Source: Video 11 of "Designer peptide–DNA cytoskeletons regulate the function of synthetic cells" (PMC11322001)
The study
No living cells are used. The authors build an artificial cytoskeleton from short self-assembling peptides (Fmoc-FF, "FF") that form filaments, joined by peptides carrying complementary DNA strands that act as crosslinkers. They enclose these structures in cell-sized water-in-oil droplets as simple synthetic cells.

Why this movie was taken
It is one of a set of bead-tracking movies comparing droplets with FF alone, with a short DNA crosslinker (A′, 8 base pairs) or with a longer one (Am-A′m, 25 base pairs of poly(A)·poly(T)). This one is Am-A′m, at 0.5 mol% crosslinker. Red is the peptide–DNA material, stained with Nile red; green is 1 µm carboxylated polystyrene microspheres, used as probe particles. Single panel, confocal, at the equatorial plane of the droplet, 1 frame per second for about 100 s. The printed clock appears to be min:s. Scale bar 30 µm. The logo and black opening frame are not data.

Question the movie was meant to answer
How do micrometre-sized particles move, or not move, within a droplet containing this crosslinked network, and does this depend on where they are?

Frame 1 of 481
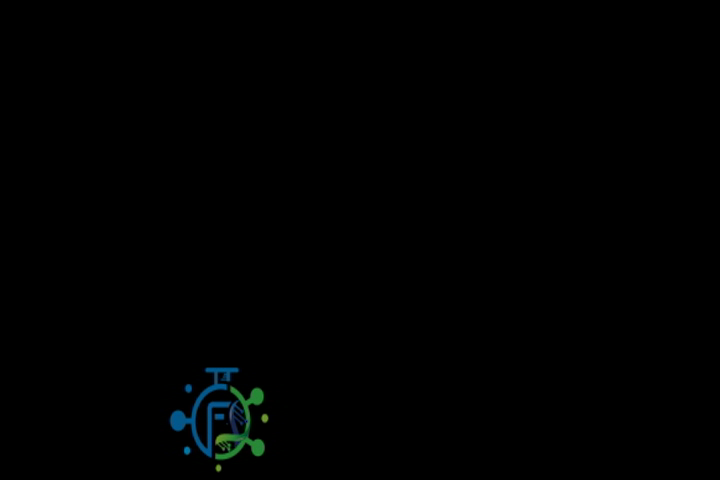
The system is a synthetic cell with no living parts: a water-in-oil droplet holding an artificial cytoskeleton. Short Fmoc-FF peptides stack through aromatic and hydrogen-bonding interactions into filaments, and a small fraction (0.5 mol%) of peptides carrying complementary DNA strands joins those filaments where the strands pair. Here the crosslinker is the longer poly(A)·poly(T) duplex of 25 base pairs, roughly 8 nm if fully paired as B-form DNA, so it should bind more stably than the 8-base-pair version. Nile red reports the hydrophobic peptide–DNA material.

The 1 µm carboxylated microspheres act as passive probes. With no motors present, thermal agitation should drive them; in plain water such a bead would wander about a micrometre each second. Beads caught in a mesh smaller than themselves, or stuck to filaments, should only jitter, while beads in fluid pockets should roam. Comparing beads at the droplet edge and in its interior therefore tests whether the network is mechanically uniform. Drift of the whole droplet would move all beads together and must be separated from this.

The state of the network is still unknown, because this opening title frame contains no droplet, filaments or beads; their arrangement and mobility have yet to be seen.

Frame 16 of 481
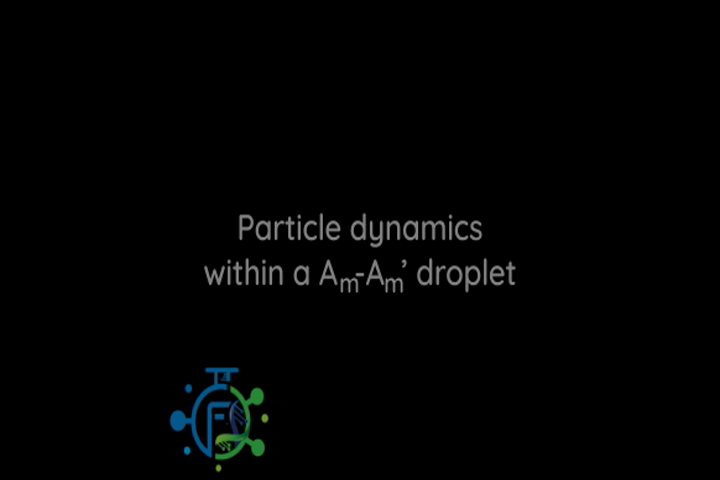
The synthetic cell has still not been shown, so nothing can yet be said about how its network or beads behave; only a title has faded in, naming particle dynamics within an Am-Am′ droplet. That confirms the crosslinker is the longer, 25-base-pair pairing, and no experimental time has been recorded.

The question for the coming frames is what this crosslinker does to the peptide network. Its effect on the beads would be indirect: a 1 µm bead is over a hundred times longer than one duplex, so a bead would be held by the mesh or bundles that the filaments form, or by sticking to them, rather than by individual DNA links. Where Nile red shows peptide material gathered will therefore probably matter more for bead mobility than crosslinker length alone, but this remains a prediction.

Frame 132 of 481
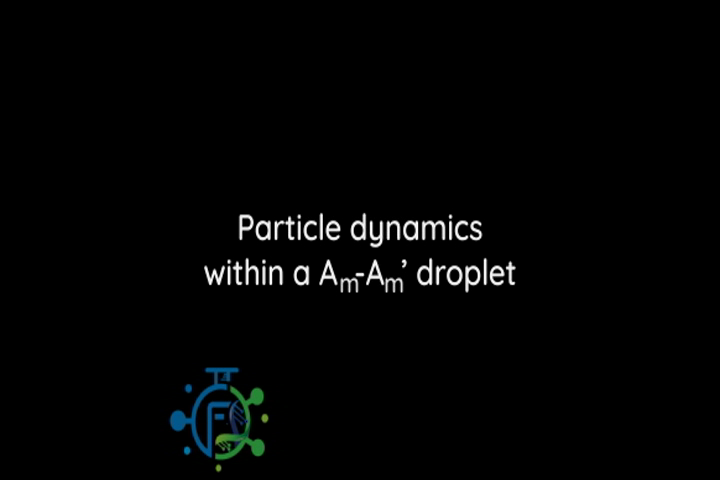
The synthetic cell has still not come into view: through frame 132 only the title is shown, so no network, bead or experimental time has been recorded, and the earlier prediction that bead mobility will follow the local peptide material is neither supported nor weakened.

When the droplet appears, the beads' behaviour over the roughly 100 s recording should separate several states. A bead in fluid should keep spreading away from its start, whereas one caged in an elastic mesh should jitter around a fixed point, and one stuck to a stiff bundle should barely move. Caging and sticking may look alike at one frame per second, so immobility alone would not prove that the DNA-crosslinked mesh is tight. A freely moving bead can also leave the equatorial plane, so a bead that vanishes would more probably be mobile than lost.

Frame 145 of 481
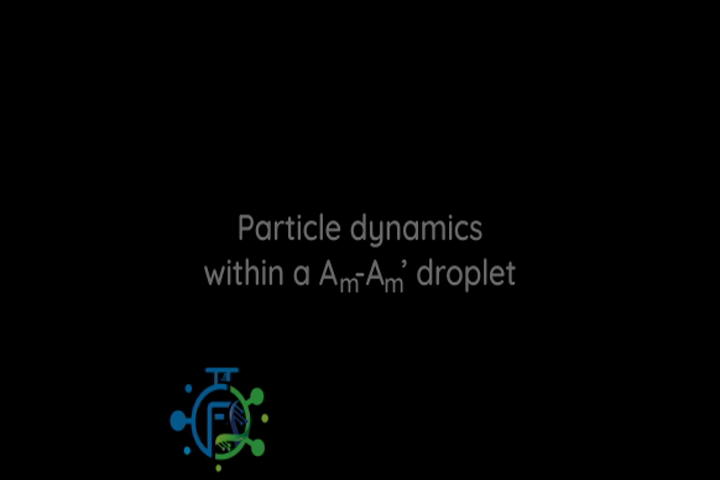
The synthetic cell is still out of view: over this interval the title only fades, so the peptide–DNA network and its beads have shown no behaviour, and the dimming says nothing about Nile red or bead fluorescence. No experimental time has passed, and the earlier predictions about caged and free beads remain untested.

When the droplet appears, its first image can show only where the peptide material and beads sit. Whether the network holds the beads will need several seconds of tracking, since a trapped bead and a diffusing one look the same in a single image.

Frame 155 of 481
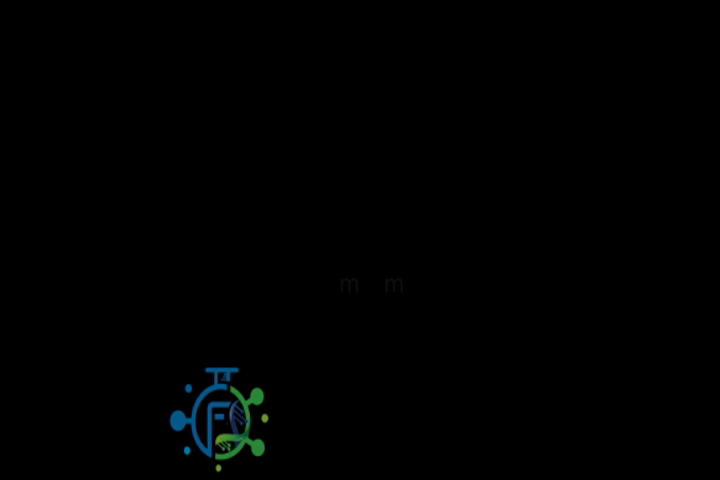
The synthetic cell has still not appeared: the title has now almost gone, no droplet, Nile red-stained network or bead is visible, and no experimental clock has started. The system therefore shows no behaviour over this interval, and the earlier predictions about caged, stuck and free beads stand untested.

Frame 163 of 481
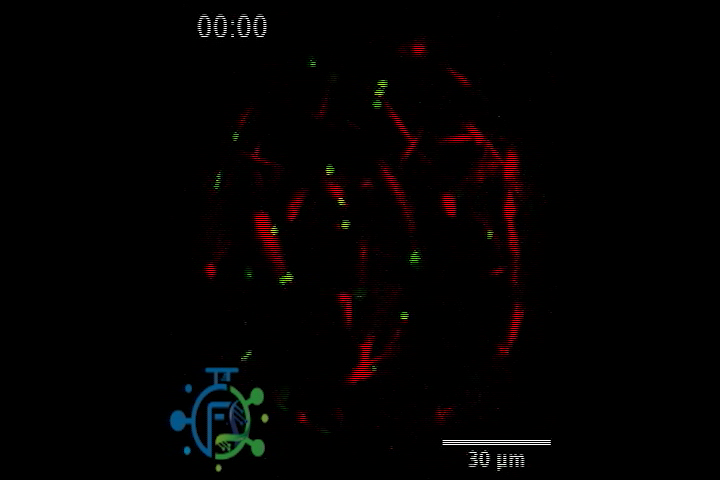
The peptide–DNA material has gathered into thick, separate bundles rather than a fine, even mesh. In this first view (00:00) of a droplet roughly 90–100 µm across, Nile red marks straight rods up to about 15–20 µm long, some meeting in V-shaped junctions. Along one side, bundles line the boundary for some 50 µm and follow its curve, probably because long, stiff rods are confined by the oil interface or adsorb to it. The bundles are micrometres thick, so each must hold very many Fmoc-FF filaments, and the 25-base-pair links plausibly help hold them side by side.

The gaps between bundles are many times wider than a 1 µm bead, which weakens the earlier idea of caging by a tight mesh, unless finer filaments escape detection. Several beads lie against bundles or at their ends, some in small clusters, while others sit in dark spaces or near the edge. Adhesion therefore looks the likelier trap, but one time point shows no motion.

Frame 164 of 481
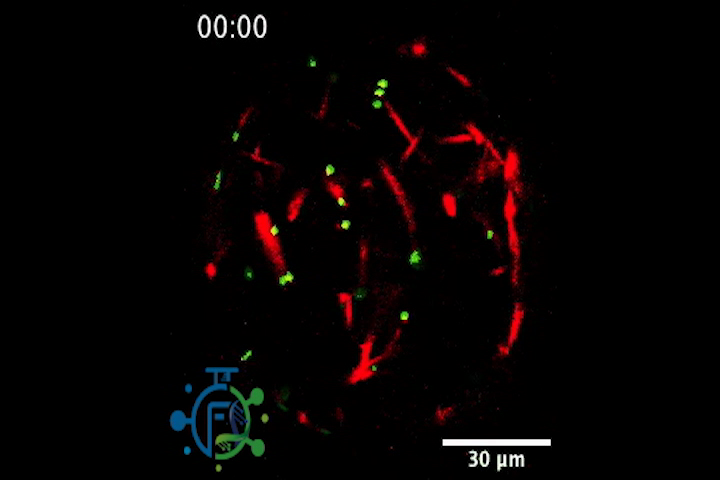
The network and beads have not changed: this is the same time point (00:00), now fully displayed, so the apparent brightening is not peptide assembly and no bead motion can be inferred.

The complete image does refine the picture of the beads. Several touch bundle sides or tips, including three in a row leading to the end of one rod and others on the thick rod in the left interior, which fits adhesion, perhaps between the polystyrene and the hydrophobic peptide, though chance overlap is possible. Faint, diffuse beads probably lie above or below the equatorial plane. Near the left boundary, away from the thick bundles, bead signals are drawn out to roughly 3–5 µm, much longer than the round ones. These could be short bead chains or single beads moving while the laser scanned them; if the latter, the sparsely filled periphery would be more fluid, which tracking should test.

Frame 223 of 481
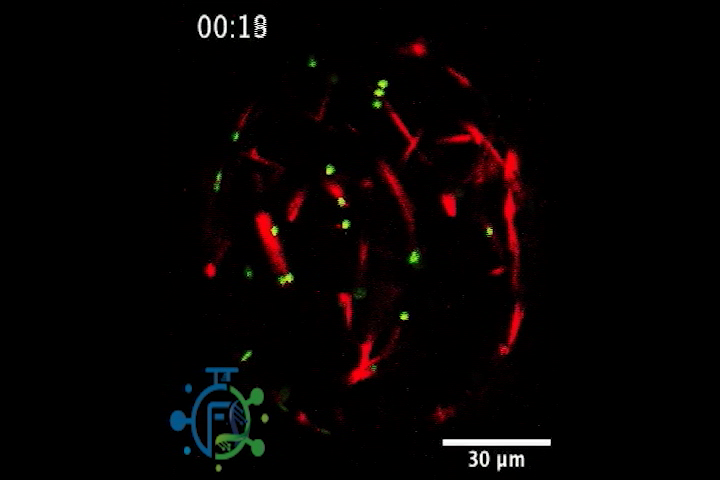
The peptide–DNA network and almost all of its beads hold still over these 18 s, so the synthetic cell's interior behaves like an arrested, solid-like scaffold at this scale. A free 1 µm bead in water would typically wander 5–6 µm in this time, yet the three-bead row, the beads along the thick left-hand rod and the clusters at bundle ends keep their places and arrangement. One bead beside a faint bundle in the right interior jitters from the start, usually within about half a micrometre of a fixed centre and spanning about 1 µm in all, as expected for a loose tether or soft cage.

Most of the beads touch visible peptide, which favours adhesion. The few in apparently empty gaps, all within about 11 µm of the boundary, are held too, as are short, separate rods. Finer filaments too faint to detect, bundles just outside the plane or the oil interface could hold these, so caging stays possible but rests on few beads. The elongated signals near the left boundary keep their position and orientation, so they are stationary and do not show a fluid periphery. They are also narrower than a round bead, so refraction at the curved oil interface may distort their images; short chains remain possible.

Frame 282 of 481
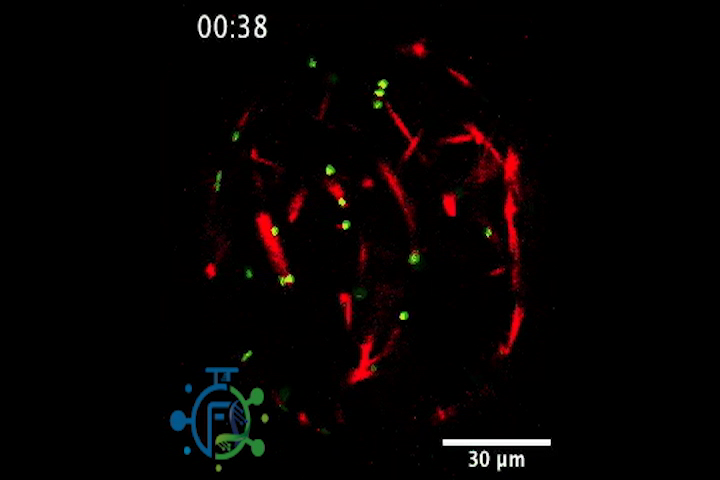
The synthetic cell stays mechanically arrested to 38 s, and the longer record argues for real confinement rather than merely slow diffusion. A free bead in water would by now typically have wandered about 8 µm, yet beads on bundles, in gaps and near the boundary keep their places, so this droplet shows no clear difference between edge and interior. The bead beside the faint bundle in the right interior still moves back and forth by roughly half a micrometre, without drifting further, as expected for a soft cage or short tether.

Faint, out-of-focus beads also persist, so they are probably held in depth too. Short isolated rods keep their angles, although in plain water thermal rotation should turn rods a few micrometres long by tens of degrees. Bead adhesion alone cannot explain that: the rods themselves must be anchored, probably by a finer crosslinked network, out-of-plane bundles or the oil interface. This movie alone cannot show how much the DNA links contribute.

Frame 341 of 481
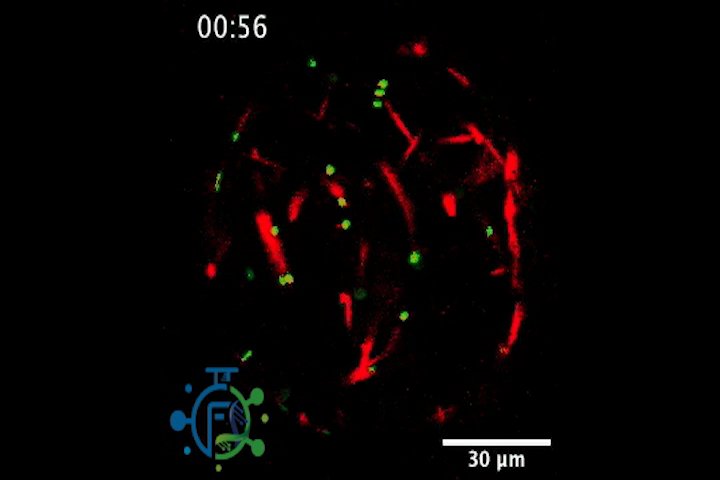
The peptide–DNA scaffold stays arrested to 56 s: rods, junctions and nearly all beads keep their places, when a free bead in water would by now have wandered about 10 µm. The bead beside the faint bundle in the right interior is still the clearest exception. It usually stays within about 0.6 µm of a fixed centre, its extreme positions are about 1.4 µm apart, and it keeps returning, so its excursions have reached a ceiling, as expected for an elastic restraint rather than slow escape.

If heat alone drives it, its spread of about 0.3 µm in each direction implies a very soft hold, roughly 0.04–0.05 pN/µm. The bead on the thick left-hand rod and the three-bead row move less than can be resolved, so they are held at least tens of times more stiffly; the bead at the tip of a faint lower rod lies between, with a small but measurable jitter. The network is therefore mechanically uneven on a local scale, still without a clear edge-to-interior trend. A bead near the left thick rod dims and recovers repeatedly, perhaps by bobbing slightly in depth, though noise could explain this. The central peptide spot has faded while neighbouring rods have neither shifted nor dimmed with it, so that piece has probably moved slightly in depth; disassembly is less likely.

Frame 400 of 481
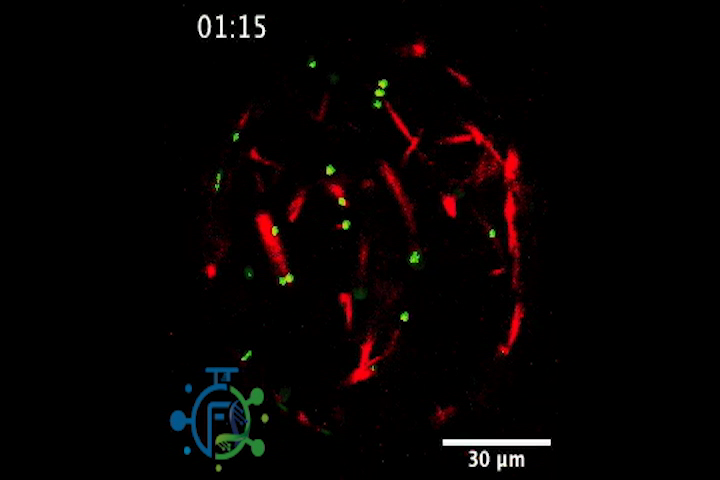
The peptide–DNA scaffold remains arrested to 01:15: rods keep their lengths, angles and V-shaped junctions, and the three-bead row, bundle-end clusters and boundary beads stay in place, although a free bead in water would typically have wandered 11–12 µm since the start. The rods show no common shift, so the droplet is neither drifting nor rotating appreciably.

The bead beside the faint bundle in the right interior ends this interval nearly 1 µm from where it was at 00:56, but it moved back and forth on the way, so this is still bounded jitter rather than escape. The bead stays next to the bundle throughout, which slightly favours attachment to a thin, flexible bundle that bends thermally, though a soft cage would look similar.

The central peptide spot, which seemed to fade earlier, has reappeared in place after flickering over seconds, more strongly than neighbouring rods and out of step with them. This suggests that this piece alone moves slightly in depth, and it weakens disassembly further. On this timescale, the crosslinked network shows no sign of remodelling.

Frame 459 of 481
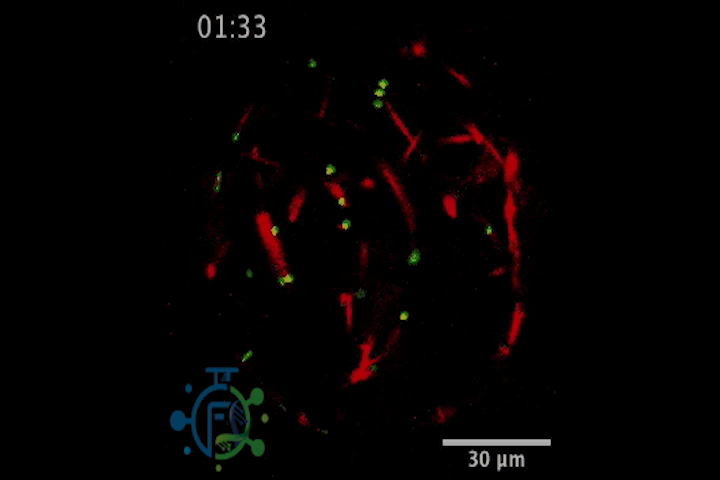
The peptide–DNA scaffold stays arrested to 01:33, by which time a free bead in water would typically have wandered about 13 µm. Rods, junctions, the three-bead row and the boundary beads keep their places, so confinement is similar at the edge and in the interior. The final dimming also affects the clock, so it is not bleaching or disassembly.

The bead beside the faint right-interior bundle again moves back and forth, ending about 1 µm from its 01:15 position, partly along the bundle's axis. Its spread has stayed almost the same since the start, and the centre of its motion has moved by only about 0.1–0.2 µm, so the restraint has neither loosened nor let the bead creep away. A soft tether or cage remains likely, and a steady slide along the bundle is not supported.

The central peptide spot ends distinctly bright in the same place despite the dimming, so noise alone is unlikely. It is probably an out-of-plane rod tip or small bundle shifting slightly in depth. Locally, then, parts of this solid-like scaffold can still flex, though this movie cannot isolate the DNA links' contribution.

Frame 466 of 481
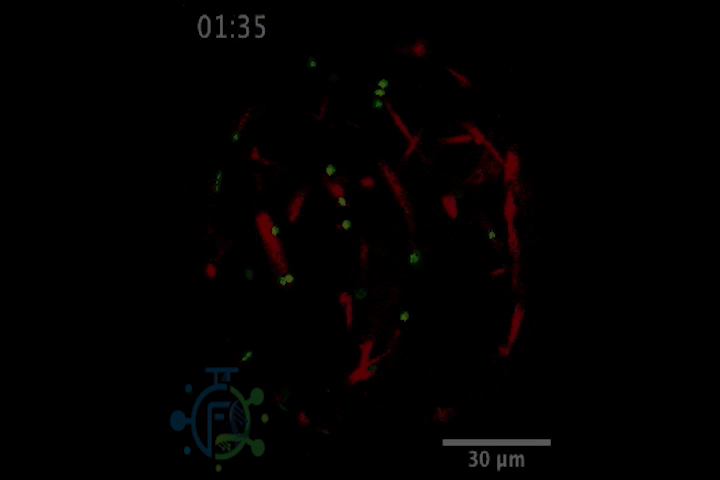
The peptide–DNA scaffold remains arrested at 01:35, while the one loosely held bead swings from one side of its range to the other. This bead, beside the faint right-interior bundle, moves about 1 µm by 01:34 and another 0.4 µm by 01:35, partly along the bundle's axis; the rods and other beads keep their places, so the droplet did not drift. Swings of about 1 µm within a second or so also occurred earlier, and the bead ends within 0.6 µm of its usual centre, so it is still exploring the same soft cage or tether and the hold has not loosened.

Its positions one second apart are partly correlated, and that memory is lost after about 2–3 s. With a hold of 0.04–0.05 pN/µm, a bead in water would lose its memory in about a fifth of a second, so the drag here is probably around six times that of water. A nearby bundle or fine, unseen filaments could supply it. An almost equal spread along and across the bundle argues against sliding along it. The continued dimming is not biological.

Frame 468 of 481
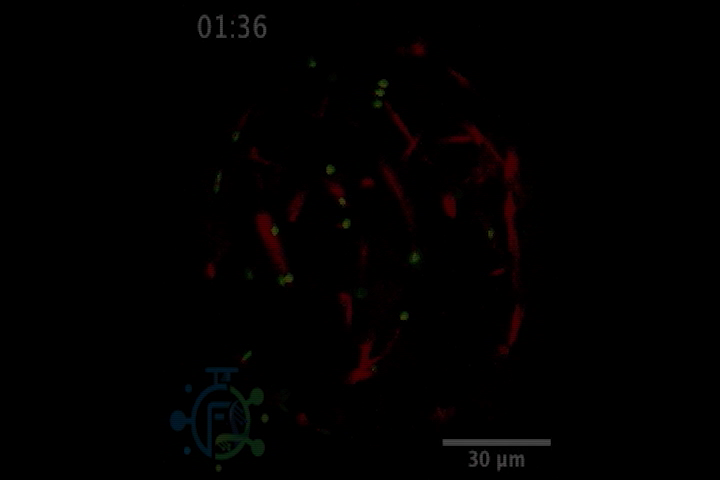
The peptide–DNA scaffold remains arrested at 01:36, and the loosely held bead beside the faint right-interior bundle turns back. After steps of about 1 and 0.4 µm one way, it moves nearly 0.5 µm in the opposite direction and ends close to the centre of its usual range, while rods and other beads hold their places. A return like this is what an elastic tether or soft cage would produce, and it counts against continued sliding along the bundle, although one reversal cannot tell a tether from a cage.

The thick rods around the right-hand junction stay put, and the faint, grainy peptide signal beside them is too weak at this stage to show whether finer strands move. The fade-out continues and hides nothing new about the peptide or beads.

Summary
This synthetic cell holds Fmoc-FF filaments gathered into thick bundles, with 25-base-pair DNA duplexes available to link them. The bundles are already formed at 00:00: rods up to about 15–20 µm long, some meeting in V-shaped junctions, and others lining one side of the droplet for some 50 µm. From 00:00 to 01:36 this scaffold stays arrested. Rods keep their positions and angles, and nearly all beads stay put, although a free bead in water would typically have wandered about 13 µm. Most beads touch visible peptide and probably adhere to it; the few in dark gaps all lie within about 11 µm of the boundary and may be held by unseen filaments, out-of-plane bundles or the interface. One bead beside a faint bundle in the right interior is held loosely: it jitters about a fixed centre, spanning about 1.5 µm in all, and never leaves. Its spread changes little through the recording, as expected for thermal motion against a soft elastic hold of roughly 0.04–0.05 pN/µm.

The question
Largely answered for this droplet. Micrometre-sized beads barely move, whether on bundles, in apparent gaps or near the boundary, as comparison of 00:18 (frame 223), 01:15 (frame 400) and 01:36 (frame 468) shows, and no bright bead is seen roaming through. I see no clear edge-to-interior difference. Mobility varies locally instead: the loosely held bead shifts nearly 1 µm between frames 341 and 400, a bead at the tip of a faint lower rod jitters by a fraction of that, and the bead on the thick left-hand rod shows no resolved movement.

The paper's companion droplets behave differently. With FF alone (Supplementary Video 9) the peptide lines the boundary: beads there are mostly held, while interior beads step about 1 µm per second and travel up to 8–9 µm while in focus. With A′ (Supplementary Video 10) beads on rods and at the edge are mostly held, and those in the open interior also roam, some by more than 10 µm. Being held at the edge therefore does not need the DNA crosslinker; losing the mobile interior is what sets this droplet apart. Its bundles also cross the interior, so the crosslinker may act by placing peptide there for beads to stick to, rather than by tightening a mesh. One droplet of each type, sampled in one plane, cannot separate these.

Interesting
First, beads often sit at rod ends, while none clearly lines the long bundle at the boundary. At least three-quarters of the beads lie within 2 µm of visible peptide, against a third to a half of random positions. Ends may expose stickier peptide surfaces, or growing rods may have pushed or trapped beads. I am fairly confident of the association with peptide, less so of the preference for ends. Test it with three-dimensional bead positions, changed bead coatings, and imaging of assembly.

Second, short, apparently isolated rods do not rotate, so something outside the visible plane probably anchors them. In another Am-A′m droplet imaged slice by slice (Supplementary Video 5), interior rods continue through several micrometres of depth and many bundles lie at the interface, so out-of-plane bundles may suffice without a fine network. I am confident they are held, but not how. Test it with z-stacks of the same droplet, smaller beads, and DNase, checking that it cuts these links.

Third, the loosest bead lies beside a faint bundle, with a hold at least tens of times softer than that of the bead on the thick left-hand rod, and drag probably several times that of water. Bundle thickness may set local stiffness; confidence is low, with one such bead. Test it with fast tracking or optical tweezers, relating stiffness to bundle thickness across crosslinker doses.

